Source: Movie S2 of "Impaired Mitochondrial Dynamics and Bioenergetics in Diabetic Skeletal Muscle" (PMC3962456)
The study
The authors put a photoactivatable GFP targeted to the mitochondrial matrix (mtPAGFP) into hind-limb muscle of adult mice by electroporation. Seven days later they image the exposed gastrocnemius (white muscle) of the living, anaesthetised animal by confocal microscopy, to study how mitochondria behave in muscle fibres in vivo.

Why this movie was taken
It is a close-up time-lapse of mitochondria in a muscle fibre after a chosen region was photoactivated with a 405-nm laser. It belongs to the basic description, before the diet comparison; the diet of this animal is not stated. Single panel. Green is activated mtPAGFP in the mitochondrial matrix (excited at 488 nm); mitochondria outside the activated region carry little or no signal at first. The text gives one frame every 30 s for this type of experiment, but the movie's own timing is not confirmed. No clock, label or scale bar is visible in the two frames seen.

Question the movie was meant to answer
What happens over time to the shape, position and brightness of the labelled mitochondria and the areas around them?

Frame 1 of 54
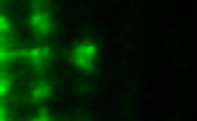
This is a living fast-twitch muscle fibre, where mitochondria are packed between myofibrils and supply ATP to the contractile apparatus and calcium pumps. In such white fibres, other work places most mitochondria in the I-bands, often paired on either side of the Z-line, with thinner tubules running lengthwise past the A-band to link neighbouring rows. mtPAGFP diffuses within a matrix but should not cross intact inner membranes. Its appearance in a previously dark mitochondrion would therefore suggest matrix continuity or fusion, whereas an isolated mitochondrion should keep its label.

The mitochondria here already follow that lattice: labelled bodies lie in regularly spaced transverse rows, probably one row per sarcomere, and some look double, as expected of Z-line pairs. One slender mitochondrial tubule spans the gap between the two most strongly labelled rows, a possible route for matrix exchange, although overlap cannot be excluded at this resolution. In the next row, one mitochondrion is strongly labelled while its neighbours are almost dark, and the rows beyond carry scarcely any signal. The view thus seems to straddle the edge of the activated region. That lone mitochondrion was either activated directly or has already received mtPAGFP through a connection not resolved here; a single frame cannot tell which.

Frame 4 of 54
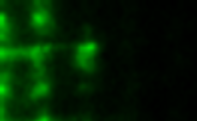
The mitochondria hold their places in the sarcomere lattice, as expected of organelles caged between myofibrils, and what changes is mainly the fine links between them. The lone labelled mitochondrion now has a possible connection: a weak mtPAGFP signal spans the gap to the second row, hazy at first and by now a thin strand in line with the tubule linking the first two rows. If this is a matrix tubule, it offers a route by which that mitochondrion could have received label. A slight focus shift in the living muscle could equally have revealed an existing tubule, so this is not yet evidence of new growth or fusion.

The same mitochondrion also shows a faint extension along its own row, perhaps a thin branch around the myofibril. Its brightness rises and falls without a trend, its neighbour stays weak, and the rows beyond remain dark, so no net spread of mtPAGFP is evident. Any exchange across this boundary is either slow or restricted to a few connections.

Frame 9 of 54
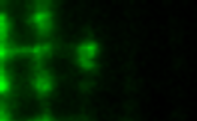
The mitochondrial network is essentially holding steady, with no net passage of mtPAGFP into the unlabelled territory: the weak neighbour of the lone mitochondrion gains nothing lasting and the rows beyond stay dark. The faint link from the second row to the lone mitochondrion fades and returns along the same path, then is barely visible now. That recurrence fits a thin, pre-existing tubule lying near the edge of the optical section better than repeated fusion and fission. The tubule joining the first two rows persists but now looks thinner, while mitochondria in several rows change outline together, which points to a small shift of the muscle through focus.

The lone mitochondrion now looks curved, with two brighter ends around a dimmer notch. It may bend around a myofibril or be two closely apposed bodies; because its lower limb came and went in earlier frames, this need not be remodelling. Its retained label suggests its matrix is not draining rapidly into dark neighbours.

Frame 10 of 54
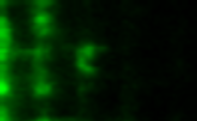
The lone labelled mitochondrion now shows a short, thin process reaching lengthwise from its upper end toward the next, still dark row. The process lies roughly in line with the tubule joining the first two rows, so it probably occupies the same kind of corridor alongside a myofibril. It could be a tubule growing out, as mitochondria do before contacting a partner in other cells, or an existing one brought into focus. The second reading is at least as likely: the mitochondria in several rows shift slightly together and the first tubule dims in the same interval. The process stops short of the next row, which gains no mtPAGFP, so there is no sign of fusion.

The body of this mitochondrion now reads as a continuous C, its notch open toward the dark side. That favours one organelle bent around a myofibril over two apposed bodies, though the change of focus makes this tentative.

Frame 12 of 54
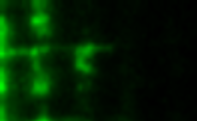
The lone labelled mitochondrion's lengthwise process now reaches farther toward the dark row, its tip advancing a little in each frame while the mitochondrion itself moves slightly the other way. Stepwise lengthening in one direction strengthens the case for an outgrowing tubule. It remains provisional, because the tubule joining the first two rows and several mitochondria sharpened at the same time, so a better-focused tip could also look longer. The process still ends short of the next row, which carries no mtPAGFP, so there is no sign of fusion.

The tubule between the first two rows is strong again, so its earlier thinning and dimming probably reflected focus rather than constriction. It meets the second row at a bright node, where a transverse strand leads toward a larger mitochondrion in that row. From beside the node, the faint link again runs toward the lone mitochondrion. The layout suggests a branched network along and around the myofibrils, though shared matrix across these junctions is not shown.

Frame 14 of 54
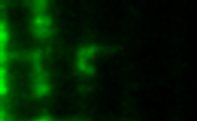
The lone mitochondrion's lengthwise process now reaches most of the way to the next row's expected position. It did not simply keep advancing: its tip first held still, then appeared farther out in the latest frame, by more than the small forward shift shared by the mitochondrion and the second row. The tubule between the first two rows blurred and dimmed in that same step, so uniformly sharper focus cannot explain the added length, which modestly supports real extension. A tilt of the fibre could still bring in more of an existing tubule while the first one leaves the optical section.

The process is also fainter and tapered, as if it were thin or slanting out of focus. The next row has gained no clear mtPAGFP, so contact or fusion is not shown. The C-shaped body persists, supporting a single bent organelle. The faint link back to the second row is lost again, probably because of the focus change rather than fission.

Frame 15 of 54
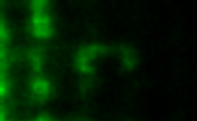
A mitochondrion in the dark row has probably just fused with the lone labelled one and received matrix contents. Between two frames, the lengthwise process comes to bridge the sarcomere, and a body at the next row's expected position, no brighter than its dark row until now, carries mtPAGFP at about 60% of the donor's peak brightness. In cultured cells, matrix-targeted PAGFP spreads through one continuous matrix within about 2 s (PMC3981180). Such an abrupt fill, just after the tip had reached the edge of the row, therefore fits a barrier opening better than slow leakage through an already open tubule.

The C-shaped donor, however, dims only about 10%, although the new body holds nearly half as much label as the donor. The visible total therefore rises, which simple sharing of the donor's own pool does not predict. Either the donor is being topped up from the activated rows, or some label has come into the optical section. Focus is changing: the tubule between the first two rows almost disappears. Focus could have revealed an already labelled partner, and the new limb could be the donor's own extension turning along the row. Label retention would exclude a momentary optical flicker, but would not by itself prove fusion.

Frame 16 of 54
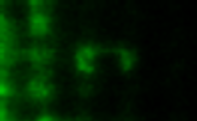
The newly labelled partner mitochondrion keeps its mtPAGFP, as expected if it fused with the lone mitochondrion. The two bodies are not equal: the partner reaches about two-thirds of the donor's peak brightness and holds a little under half as much total label, much as one frame earlier. A smaller or thinner organelle sharing the same matrix pool could look this way, but so could incomplete mixing or a partner only partly in the section. The lengthwise connection still spans the sarcomere but has thinned to a fine strand, leaving most of the label in the two bodies, one in each row. That is the dumbbell form expected of two I-band mitochondria joined by a narrow tubule squeezed between myofibrils.

The first two rows blur and dim over the same interval while this pair stays fairly sharp, so the fibre has probably tilted or shifted through focus. The strand's thinning therefore need not be constriction ahead of fission. Persistence over one more frame argues against a momentary flicker, but a pre-existing connected mitochondrion brought into focus remains possible. No mtPAGFP appears beyond the partner, so any sharing stops there for now.

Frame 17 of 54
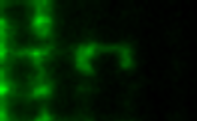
The partner mitochondrion stays labelled as the fibre settles back into focus, which strengthens the case that its label is a lasting gain. The first two rows, their tubule and the bright node are sharp again, much as they were when the partner's position was still dark. A simple focus shift should therefore have hidden the partner again, although a tilt that differs across the fibre is not fully excluded. The new limb could still be the donor's own outgrowth turning along the row rather than a separate organelle.

The link between the two bodies is now a brighter, continuous tubule, so its earlier thinning was probably optical and not constriction before fission. The donor remains C-shaped and is back to the brightness it had before the partner appeared, while the partner holds a little over 40% as much label. The partner's gain has thus not visibly drained the donor. If they fused, the donor was probably resupplied from the activated rows, or part of it has moved better into focus. The recovery of the first rows also makes bleaching a poor explanation for their earlier dimming. Beyond the partner, the mitochondria remain dark.

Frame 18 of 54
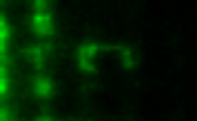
The donor and its partner remain a joined pair, and the partner has now kept its mtPAGFP through opposite swings of focus. This makes a brief optical appearance less likely, though not a pre-existing connected organelle or the donor's own limb. The tubule linking them is a fine strand again, as it was two frames ago. Both times it thinned as the tubule between the first two rows faded, so its calibre seems to follow the depth of the optical section and gives no sign of fission.

The same shift probably explains the second row, where the node dims, the tubule no longer visibly reaches the first row, and the strand toward the larger mitochondrion breaks up while that mitochondrion looks rounder. Real retraction is possible, but this tubule has faded and returned before. The donor stays C-shaped, with its limbs more sharply resolved. No mtPAGFP passes beyond the partner, so continuity still appears confined to this pair.

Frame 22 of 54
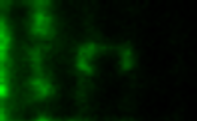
The donor and its partner remain a stable pair, with mtPAGFP persisting in both and no clear passage into the mitochondria beyond. For most of this interval the connecting tubule turns smoothly into the partner, which looks like a slender limb along its row. My earlier dumbbell description therefore depended on focus. A smooth bend suits either a well-merged fusion product or the donor's own tubule turning at the next I-band, so label alone cannot distinguish them.

The tubule finally fades at mid-span while both ends stay labelled. The lengthwise tubule from the second row briefly recovers, then disappears in the same step, as the transverse strand in that row becomes more continuous. Lengthwise and transverse branches probably lie at slightly different depths around the myofibrils, so a small focus shift explains this better than simultaneous fission. Haze along the donor's row is too weak and diffuse to show transfer to its neighbour.

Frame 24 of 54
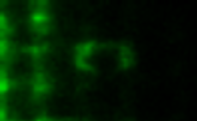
The donor and its partner remain a connected pair: the tubule that had faded at mid-span returns as a continuous strand, then becomes broader and fainter while both ends keep their mtPAGFP. Recovery this quick along the same path fits a tubule drifting through the optical section better than fission followed by refusion. The partner narrows and then widens into an outward-bowed limb, and the donor dims and recovers, so neither change shows swelling, label transfer or bleaching.

In the second row, the node and a short lengthwise process toward the first row reappear as the transverse strand weakens. This reverses the previous change and supports lengthwise and transverse branches lying at different depths around the myofibrils. The process does not clearly reach the first row, so renewed continuity there is not shown. Mitochondria beyond the partner stay dark, and any matrix sharing still appears confined to the pair.

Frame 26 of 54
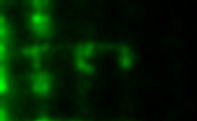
The branch point in the second row now resolves as a three-way mitochondrial junction: one short arm points toward the first row, one toward the donor, and a transverse arm toward the larger mitochondrion. Because the lengthwise and transverse arms sharpen together, my idea that they lie at clearly different depths is too simple; a tilting section could show them separately or together.

The arm toward the first row ends bluntly, with a dark gap beyond it, although the junction is well defined. This makes real retraction or fission of the former tubule more plausible than before, though its distal part may still run out of focus. The faint link toward the donor returns along its old path, again favouring a persistent tubule.

The donor and partner stay joined by a sharper, continuous tubule. mtPAGFP looks concentrated at the partner's free end, probably a thicker or better-focused part of the matrix, and no label passes beyond it.

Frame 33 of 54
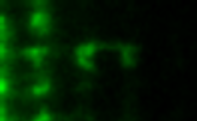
The donor and partner remain one joined pair, now long-lived enough to argue against a brief "kiss" followed by separation, if they did fuse. Their tubule is at its most continuous early in this interval, almost vanishes when the whole field dims, then partly recovers along the same path. The donor's notch fills and reopens in step, so focus explains these changes better than fission or swelling.

The partner's label spreads more evenly along its limb, so the concentration at its free end did not mark a lasting thicker region. A short, faint spur now projects from its bend toward the next dark row, perhaps a new outgrowth. It is blurred and no mitochondrion beyond gains mtPAGFP, so neither growth nor transfer is established.

The second row's junction still ends bluntly toward the first row through these focus swings, modestly strengthening the case for real loss of that tubule. Its transverse arm and faint link to the donor fluctuate without a lasting change.

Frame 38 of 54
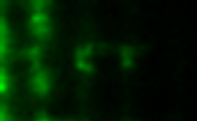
The partner mitochondrion is probably now sending its own tubule toward the next dark row, much as the donor appeared to do earlier. Its spur stays short at first, then lengthens abruptly and keeps most of that reach while the donor and partner barely move. It runs in line with the tubule joining the pair, so it probably follows the same corridor between myofibrils. Its longer reach persists as the pair and their tubule dim in the latest frame, which favours real extension, though a slanting existing tubule could still be coming into the section. The tip fades out short of the next row, where no mitochondrion gains mtPAGFP, so fusion there is not shown.

The tubule between the first two rows briefly spans the whole gap again, then fades along the same path. This weakens my earlier case for its retraction or fission: it more likely persisted partly out of focus, although breaking and rejoining cannot be excluded.

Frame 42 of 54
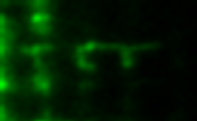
The partner mitochondrion is probably still extending its tubule toward the next dark row, pausing and then stepping forward. The tubule sharpens early but its tip holds nearly the same reach for several frames, then lands roughly a fifth of a sarcomere farther out while the donor and partner stay in place. The donor's earlier process also paused before a sudden gain in reach. Motor-driven pulling along microtubules could produce such steps, but this is a guess. The tubule linking the pair also sharpens in the last step, so better focus may account for part of the gain. The tip still stops just short of the next row, where no mitochondrion gains mtPAGFP.

The partner's former bend now reads as a T-junction: a nearly straight lengthwise tubule carries its limb as a side branch along the row. Such branching fits one connected organelle, but does not show whether fusion or outgrowth made it. The second row's junction again points an arm toward the donor, without clearly bridging the gap.

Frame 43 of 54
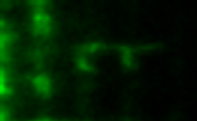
The partner mitochondrion's tubule keeps its extra reach toward the next dark row even as the tubule linking donor and partner thins and dims. This weakens the idea that sharper focus produced much of the last step, and favours real extension, although a tilt of the fibre could still favour this end. The tip lies slightly farther out, but part of the partner's limb shifts the same way, so further growth is not established. It still ends just short of the next row, where no mitochondrion gains mtPAGFP.

The second row's junction loses both lengthwise arms and most of its transverse strand in one step, while the larger mitochondrion there looks rounder. The same pattern appeared and reversed earlier, so the branches have probably left the optical section rather than divided together. The donor's C also dims between its upper and lower limbs. Fission there is possible, but the simultaneous loss of fine structure elsewhere makes focus more likely.

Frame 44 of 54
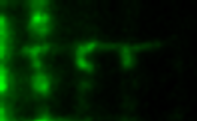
The mitochondrial network is intact, and the losses in the previous frame were optical. In the second row the three-way junction returns with both lengthwise arms and its transverse arm, in the same layout as before, which rules against several branches dividing together. The donor's C is continuous again from upper to lower limb, so the possible fission I raised there is not supported. Its tubule to the partner is also sharper and unbroken.

The partner's tubule gains no reach as the section sharpens; its tip sits at about the same place or marginally back. The growth therefore seems to have paused again, and since better focus did not lengthen it, the earlier step is harder to explain by focus alone. A retreat this small is within the frame-to-frame flicker. The next row still shows no mtPAGFP gain, so fusion there is not shown.

The junction's arm toward the first row again ends before reaching it, and only a very weak haze lies between the opposite arm and the donor.

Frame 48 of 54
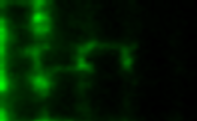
The partner mitochondrion is probably withdrawing its tubule without having fused. The tubule holds its reach for one frame, then shortens over the next three to a stub, retreating by more than half a sarcomere, and the dark row beyond gains no mtPAGFP. Nearly all of this happens in the first two of those steps, while the tubule joining donor and partner stays as bright as before; that tubule dims only in the latest frame. A uniform focus change therefore does not explain the loss, though a tilt could. If real, my earlier growth steps were reversible probing and not steady progress toward fusion.

Meanwhile the donor appears to send a new process from its lower limb back toward the second row. It emerges at the donor as a short, faint strand, then in the next frame spans nearly the whole sarcomere, ending near the larger mitochondrion and the transverse strand. This path is distinct from the faint link seen before, and no strand was visible there when the donor was at its sharpest shortly before, so growth from the donor is favoured over a reappearing tubule. Contact is unresolved, and the donor does not brighten, so matrix transfer is not shown.

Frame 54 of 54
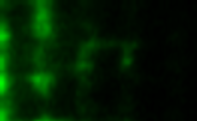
The mitochondrial network ends the movie with the donor and partner still joined and no mtPAGFP passing lastingly beyond them, but the partner is changing shape. Its label gathers in a compact, rounded body at the free end while the limb leading to it fades to roughly half that brightness. The contrast persists as focus drifts, so the limb is probably thinning or slanting away; constriction ahead of fission is possible, but no separation is seen. The donor and the joining tubule fade, recover partly and dim again, which points to focus, with some bleaching possible.

The partner's tubule toward the dark row stays a short stub even when the pair sharpens, strengthening the case that it really withdrew without fusing. The donor's new process toward the second row weakens but stays traceable along the same path, brightens again, and fades to a faint trace only in the last frame, when the second row's junction also blurs. It is thus a persistent strand, and its final fading need not be retraction.

Over the whole movie, row positions stay fixed while thin lengthwise tubules change. The partner's abrupt, lasting gain of label remains the best candidate for fusion, though an outgrowing limb of the donor is still possible.

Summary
In this white fibre, mitochondria sit in one transverse row per sarcomere, held between myofibrils, while thin lengthwise tubules provide possible routes for sharing matrix between rows. Times assume the unconfirmed 30 s per frame and are probably minimum values: a wider-field movie of the same fibre contains an image missing here between frames 3 and 4. At first, one labelled mitochondrion, the donor, lay just beyond the bright activated rows with dark rows beyond; earlier images in the wider movie show it at the end of a tubule from the second row. From frame 10 (4.5 min) a process reached from it toward the next row, nearly arriving by frame 14 (6.5 min). At frame 15 (7 min) a body in that row abruptly carried mtPAGFP, probably by fusion, though it could be the donor's own limb. The pair stayed labelled to the end (26.5 min), their tubule fading and returning with focus. The partner then extended a tubule toward the following row (about frames 33–45, 16–22 min) and largely withdrew it by frame 48 (23.5 min) without passing on label. From frame 47 (23 min) the donor held out a new process back toward the second row. Rows kept their positions throughout; tubules were the changeable part.

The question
The movie answers partly. Position is clear: mitochondria stay in their sarcomere rows throughout (frames 1–54). Shape changes mainly through thin tubules: the donor's process lengthens (10–14), the partner's extends (33–45) then shortens (45–48), and the donor's second process appears (47–48). Late on, the partner's label gathers in a rounded free end (49–54). Around the labelled mitochondria, one dark site gains mtPAGFP suddenly (14–15) and keeps it, while neighbouring sites show no clear lasting gain. The partner took on a little under half as much label as the donor, yet the donor lost only about a tenth and had recovered by frame 17. Redistribution of the donor's own visible label therefore cannot explain the gain; resupply from the activated rows, or label moving into the section, is needed. The donor is about half as bright by the end, a gradual loss to which focus and bleaching may contribute. Fusion is likely but unproven, because a single optical section cannot exclude outgrowth or a tilted, pre-existing tubule.

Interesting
1. The donor's first process and the partner's both ran lengthwise, nearly in line with each other and with the tubule joining the first two rows. Corridors between myofibrils may decide which mitochondria can meet. The alignment is fairly sure, its cause a guess. Label microtubules and sarcomeres, and test whether depolymerising microtubules stops extension.

2. The donor's process apparently delivered label, whereas the partner's reached almost to the next row and withdrew. Tubules may probe reversibly, with fusion depending on a competent target. In human muscle with mitochondrial disease, electron microscopy finds both free-ended and connecting nanotunnels (PMC6513570). Confidence is moderate for withdrawal, low for the mechanism. Image rapid z-stacks with a second colour marking all mitochondria, with and without mitofusins or OPA1.

3. Label reached one site, yet the donor's neighbours in its own row stayed nearly dark. Matrix sharing may run preferentially along the fibre. Confidence is low, from one event. Photoactivate single mitochondria in many fibres, compare lengthwise with transverse spread, and check continuity by electron tomography.

